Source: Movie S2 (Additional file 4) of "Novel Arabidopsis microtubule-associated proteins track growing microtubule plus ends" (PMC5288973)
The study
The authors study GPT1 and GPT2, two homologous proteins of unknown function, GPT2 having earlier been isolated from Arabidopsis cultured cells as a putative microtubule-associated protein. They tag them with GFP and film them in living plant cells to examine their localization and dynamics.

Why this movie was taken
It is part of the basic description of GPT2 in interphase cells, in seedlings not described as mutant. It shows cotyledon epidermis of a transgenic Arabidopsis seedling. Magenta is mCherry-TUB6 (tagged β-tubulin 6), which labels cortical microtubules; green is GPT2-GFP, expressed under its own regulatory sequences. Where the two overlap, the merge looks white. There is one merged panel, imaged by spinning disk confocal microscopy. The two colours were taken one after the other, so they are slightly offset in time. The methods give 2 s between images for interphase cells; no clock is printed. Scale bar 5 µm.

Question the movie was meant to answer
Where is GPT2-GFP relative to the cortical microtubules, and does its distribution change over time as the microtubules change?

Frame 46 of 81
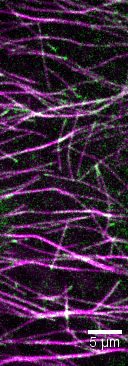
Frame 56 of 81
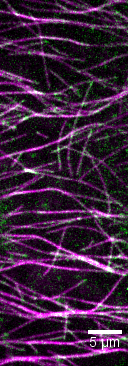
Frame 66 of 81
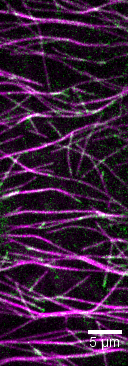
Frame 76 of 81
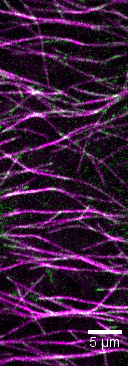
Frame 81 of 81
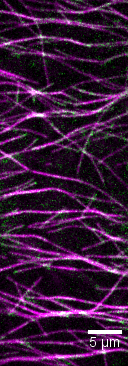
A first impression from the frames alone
A new GPT2-tipped arm leaves close to the site where a crossing microtubule was probably severed. Seen: the microtubule is continuous through the crossing at frame 58, the crossing is bright at frame 60, and a gap is present by frame 62. A short oblique remnant remains near the crossing around frames 65-67, and that part of the bundle is GPT2-rich at frames 66-69. From frame 71 a GPT2 tip leaves the bundle leftward within about 2 µm of the old crossing, advancing about 3.5 µm by frame 81. Established: katanin can sever at crossovers, and rescue of the lagging plus end can multiply microtubules. Inference: the shallow arm may be that new plus end rescued and redirected along the bundle, turning a steep microtubule into a bundle-aligned one. The notes list the severing and the late arm separately and do not link them. A strand growing in from above the bundle, or independent nucleation, is also possible.

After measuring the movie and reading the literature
Cut microtubule's stub probably regrows along a bundle
In one event in one leaf cell, a steep microtubule broke where it crossed others and, about three frames later, a GPT2-tipped end appeared at the break, entered the crossed bundle and left it sideways; regrowth of a leftover piece is the likeliest but unproven cause.

Plant cortical microtubules that cross others are often cut at the crossing by katanin. The half behind the cut usually shrinks away, but its new plus end can be rescued. The first reader suggested that a GPT2-tipped arm late in this movie was such an end, redirected along a bundle. This is one event in one cell, and its cause cannot be tested here: there is no katanin or γ-tubulin marker and no repeat.

The sequence is there. A steep microtubule grew down through two crossings and was continuous up to frame 59. At frame 60 it was broken at the upper crossing and its upper half then disappeared; at frames 61-62 a second gap opened beside the lower bundle. The reader noted one break. The two breaks left a piece about 2 µm long, still visible at frame 61 and almost gone at 62. The lower half survived with a slowly receding minus end, as described for severed Arabidopsis microtubules.

At frame 63 GPT2 flared on the old track (39 to 180 in one frame) and lattice reappeared within 0.3 µm of its former position. That tip can be followed into the lower bundle, leftward along it, and out as the arm: 1.8 µm in frames 63-71, then 3.7 µm in frames 71-81 at 0.19 µm/s. The link from cut site to arm, which the reader inferred, is now traced.

What remains open is where the growing end came from. I favour rescue of the middle piece, at about 0.55. Neither a GPT2 comet nor a tubulin step came along the neighbouring strand beforehand, although both measures catch a later microtubule there, and chance nucleation so near in place and time is improbable at the published rate (my arithmetic). Against it, the stub at frame 62 is within noise, and the regrown strand joins its neighbour smoothly at an angle that suits branching. An end already paused in that strand is also possible.

The paper reports that GPT proteins return when growth resumes, shown for GPT1; Fig. S2, made from this movie, does not show the event. Breaks at crossovers and regrowth of severed ends are established, the latter under blue light with CLASP. All that is left as new is direction: here the presumed regrown end joins the aligned bundle. Chosen after the fact and without a repeat in a limited look at two other movies, it is a probable example of known behaviour, not a new mechanism.

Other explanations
(a) New branch nucleation on the y=259 strand at the cut site, about 0.22. For: junction angle about 30-45° against a published 42±10°; smooth junction; stub not resolved at frame 62. Against: random nucleation so close in place and time is unlikely; residual lattice at frame 61.
(b) A pre-existing end from the right-hand strands, about 0.15. For: several leftward GPT2 tips leave the same node. Against: no comet and no tubulin step right of x=63. Not excluded: an end already paused in the strand before frame 55.
(c) Unrelated start within the lower bundle, <0.05. Against: the GPT2 spot is first seen above the bundle, on the old track.
(d) Ordinary catastrophe or focus loss rather than a break, <0.05. Against: gaps are internal, neighbours are unchanged, and pieces on both sides outlive the gap by at least a frame.

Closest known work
Nearest opened: PMC10095862 (review): katanin severs the crossing microtubule at crossovers; lagging halves mostly depolymerise; under blue light CLASP protects new plus ends, which resume growth and amplify discordant microtubules. Same: break at crossovers and regrowth of the lagging plus end. Left as new: only that, in one event, the presumed regrown end joins the array-aligned bundle.
PMC8211667 (opened): Arabidopsis, mCherry-TUB6; new plus end shrinks rapidly, minus end slowly seconds later; gives nucleation rate and branch angle. Same as the break and lower half here; the passages read do not mention rescue after severing.
PMC10095967 (opened): model with stabilisation after severing; leaves out zippering.
PMC5288973 (source, opened): GPT recruitment on rescue.
PMC6314540 (Lindeboom 2019): likely the closest primary result, but not in the open collection; known only through the review.

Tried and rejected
First examined the wrong steep microtubule (x=66, y 300-340), which disappears at frames 65-67 with no arm. Box intensity cannot settle continuity at frame 62. Arrival from the right: GPT2 test and tubulin step test both negative, each detecting the later rightward microtubule. Two automated searches for other breaks failed: 190/200/315 candidates (main, S7, S1) and, requiring intact flanks, 219/201 (main, S7); the 14 shown per movie were mostly shrinkage, crowding or bleaching and gave no clear analogue. So no rate of regrowth after breaks could be measured. Inspection of S7 crops and one S1 crop, frames 20-50, showed no clear analogue.

